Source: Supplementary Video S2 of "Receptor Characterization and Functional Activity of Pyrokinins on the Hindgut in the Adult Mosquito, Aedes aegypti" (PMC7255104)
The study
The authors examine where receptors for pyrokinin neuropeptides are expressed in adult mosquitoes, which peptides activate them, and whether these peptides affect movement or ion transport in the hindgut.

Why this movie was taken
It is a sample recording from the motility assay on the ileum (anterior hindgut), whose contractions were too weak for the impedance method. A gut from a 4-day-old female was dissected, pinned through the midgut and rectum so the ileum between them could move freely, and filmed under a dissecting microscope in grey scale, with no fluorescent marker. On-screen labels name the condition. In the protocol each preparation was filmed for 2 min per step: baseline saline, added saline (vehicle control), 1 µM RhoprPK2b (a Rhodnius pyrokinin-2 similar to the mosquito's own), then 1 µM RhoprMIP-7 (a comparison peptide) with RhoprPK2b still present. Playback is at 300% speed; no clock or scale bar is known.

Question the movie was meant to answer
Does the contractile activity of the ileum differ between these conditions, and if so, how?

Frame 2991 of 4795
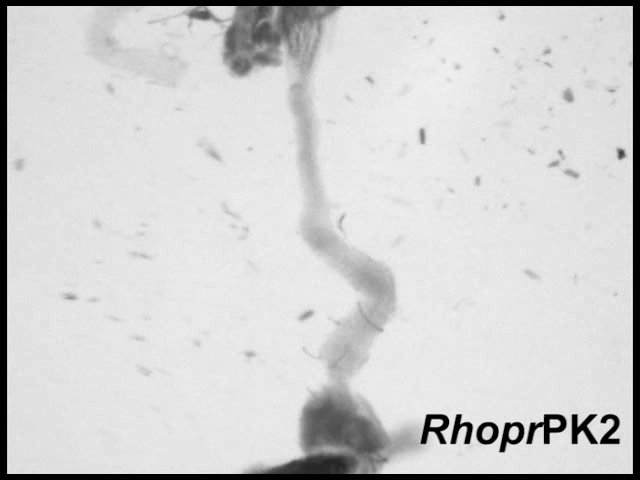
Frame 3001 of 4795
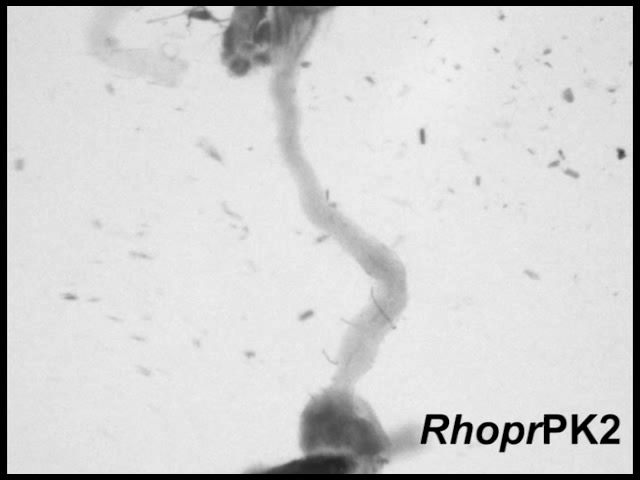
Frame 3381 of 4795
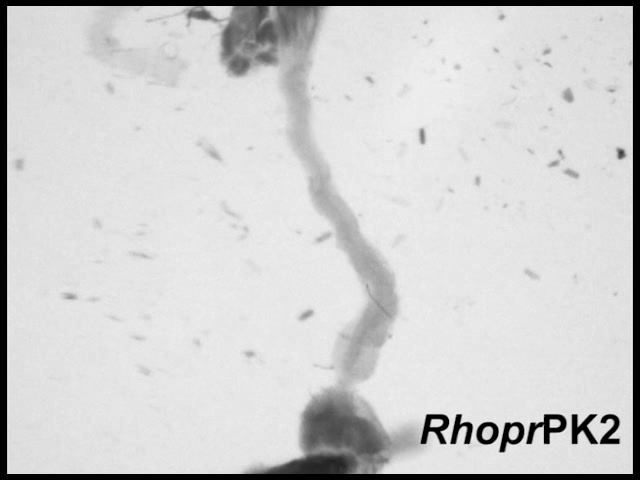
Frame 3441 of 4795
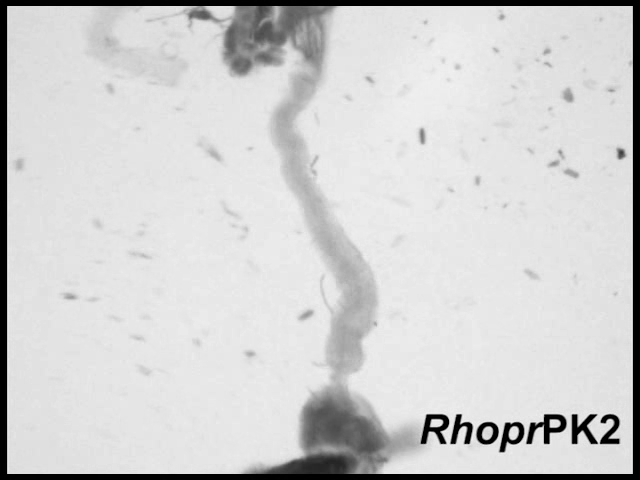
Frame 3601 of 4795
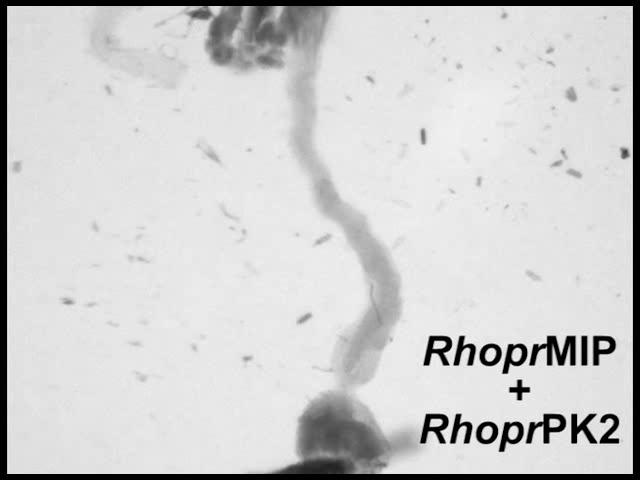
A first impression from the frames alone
The same ordered sequence runs twice under RhoprPK2b: weak twitch, posterior hold, pyloric narrowing, rectum-ward wave. Two episodes share their order and, roughly, their timing. A weak middle/posterior twitch (2801–2817; 3321–3337) comes about 6 s before a held posterior contraction (onset near 2865; near 3385). About 4–5 s later the funnel at the junction narrows and darkens (2913; 3425), and a wave then crosses about two-thirds of the ileum in 6–7 s. The held contractions differ in density, yet the order repeats about 52 s apart. This looks more like a multi-step motor programme with a small forerunner than independent twitches. Two repeats could be chance, and the steps were read about every 8 frames, so each delay is uncertain by about 1 s. Under both peptides the final wave follows a shorter version with no clear forerunner.

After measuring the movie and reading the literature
Mosquito hindgut repeats a loosely ordered contraction bout
In one mosquito hindgut exposed to a pyrokinin, two bouts ran in the same order (contraction near the rectum, pinch at the midgut junction, kink moving toward the rectum), but a first strong contraction did not, related bouts appear in other conditions, and the small twitch beforehand is not a reliable forerunner.

Several tests this claim needs could not be run or came out against it. There is no time-matched saline and only one gut with a readable junction, so drug cannot be separated from elapsed time. The wave is visible by eye, but drift of the motion centre after the four pyloric knots did not exceed that at other active times, and a row-timing measure worked in three of four.

What is seen is a repeated order. In the first bout under RhoprPK2b a weak middle/posterior twitch (2793-2817) comes before a posterior hold (2865), a dark pyloric knot (2913) and a kink moving toward the rectum (2921-2969). The second has the same steps at 3321, 3385, 3425 and 3433-3489. Lags are 6.4-7.2 s and 4-4.8 s, each uncertain by about 0.8 s. The background is still, so drift is not the cause. The third strong contraction in that phase (2585) has none of the other steps, and the two holds differ in form.

The forerunner fails. It precedes two of four knots, and in the other gut weak twitches are scattered through the quiet, 3.5-18.9 s before the next strong bout. The reader named this as refuting. The supporting P of 0.027 was computed after seeing the data.

The later steps hold better. By eye, four of four compact knots, two with MIP-7 present, are followed by a rectum-ward kink. Knots follow four of five posterior/middle onsets under peptides and 0 of 18 before. That leaves open a peptide or time effect. Yet related bouts exist without peptide: saline 1841-1945 bunches, darkens the junction and sends down a kink, baseline 1009-1057 shows similar pieces in a different order, and baseline 785 shows junction darkening alone. The other gut repeats only the posterior-first order, in saline and peptide.

I favour a loosely ordered spontaneous bout that stands out when contractions become rarer. Pulling on the pinned gut may contribute. Whether muscle or the pyloric nerve net (Fig. 2) sets the order is untested.

The paper plots only rate, contraction duration and relaxation (Figs 6, 7), and its supplement adds captions only. The nearest opened work is the ordered hindgut-then-sphincter cycle of fly larvae. What is left as new is a pyloric-ileal version in one adult mosquito gut; older mosquito work could not be read.

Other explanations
1. Fixed programme with an obligatory forerunner (about 0.07). AGAINST: a forerunner precedes 2 of 4 knots and 2 of 3 strong PK2b contractions; none before 2585, 3769 or 4553. In Video_1 PK2b, weak twitches are scattered (2122, 2150, 2220-2234, 2276, 2584-2598, and one near 2740) with lags of 3.5-18.9 s: the reader's own refutation criterion. FOR: Video_2's only two clear PK2b twitches both precede the pyloric bouts; random placement P = 0.027, post hoc.

2. The compact knot and its bout depend on RhoprPK2b, or on time and repeated solution changes (about 0.25). FOR: knots after 4 of 5 peptide onsets versus 0 of 18 earlier. AGAINST or unresolved: one gut; knots chosen by eye; onsets not independent; drug confounded with time, gut position and Malpighian tubule position; softer junction darkening already at 785, 1009-1017 and 1849. No time-matched saline exists, so this cannot be separated.

3. Independent contractions lining up by chance (about 0.13). FOR: n = 2, loose lags, wave not above its null. AGAINST: 4 of 4 knots followed by a visible kink.

4. Mechanical pull in a gut pinned at both ends (about 0.04 as the whole story). Explains the streaked, stretched funnel during holds (1505, 1657), less well a knot 4-5 s after the hold begins.

5. Imaging artefact (about 0.01): debris and background stay still.

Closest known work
Nearest opened: PMC4244571 (Drosophila larva): repeated, ordered contraction of posterior hindgut then anal sphincter every 38 s, driven by motor neurons firing in sequence. Same: stereotyped hindgut bout ending in a sphincter step at tens-of-seconds intervals. Differs: intact larva, anal sphincter. Left as new: only the pyloric constriction and following rectum-ward kink in an isolated adult mosquito ileum, in one gut.
PMC12173514 (crayfish hindgut, opened): travelling contractions with directional bias persist after denervation; crustacean, mostly posterior-to-anterior.
PMC6602202 (Bombyx, opened): spontaneous ileal contractions inhibited by peptides, kymographs at one constriction; no pyloric-ileal sequence in passages read.
PMC12928595 (Aedes RYamide, opened): nerve plexus at the pyloric valve and along the ileum; anatomy, no sequence in passages read.
PMC12841863 (beetle hindgut, opened): electromyographic bursts, general peristalsis.
PMC7255104 (source, opened): same movie; rate and durations only.
Not accessible: Messer and Brown 1995 on mosquito hindgut contractions, cited by the source, which may describe the pattern.

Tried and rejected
Kink tracker locked onto fixed rows and was discarded. Row-by-row peak timing gave a gradient in 3 of 5 visible waves. Motion-centroid drift did not separate knot bouts from other active times; it may be insensitive because it also misses the kinks visible at 1849 and 3849, so it neither proves nor excludes a wave. Junction darkness also peaks in baseline and saline (785, 1009, 1041, 1329, 1849), so 'compact knot' rests on inspection of crops. Weak-twitch detection is threshold-dependent; 1.2-2.0 events are mostly slow relaxation in Video_2. Not possible: full-rate traces, shuffled trains over several guts, time-matched saline.

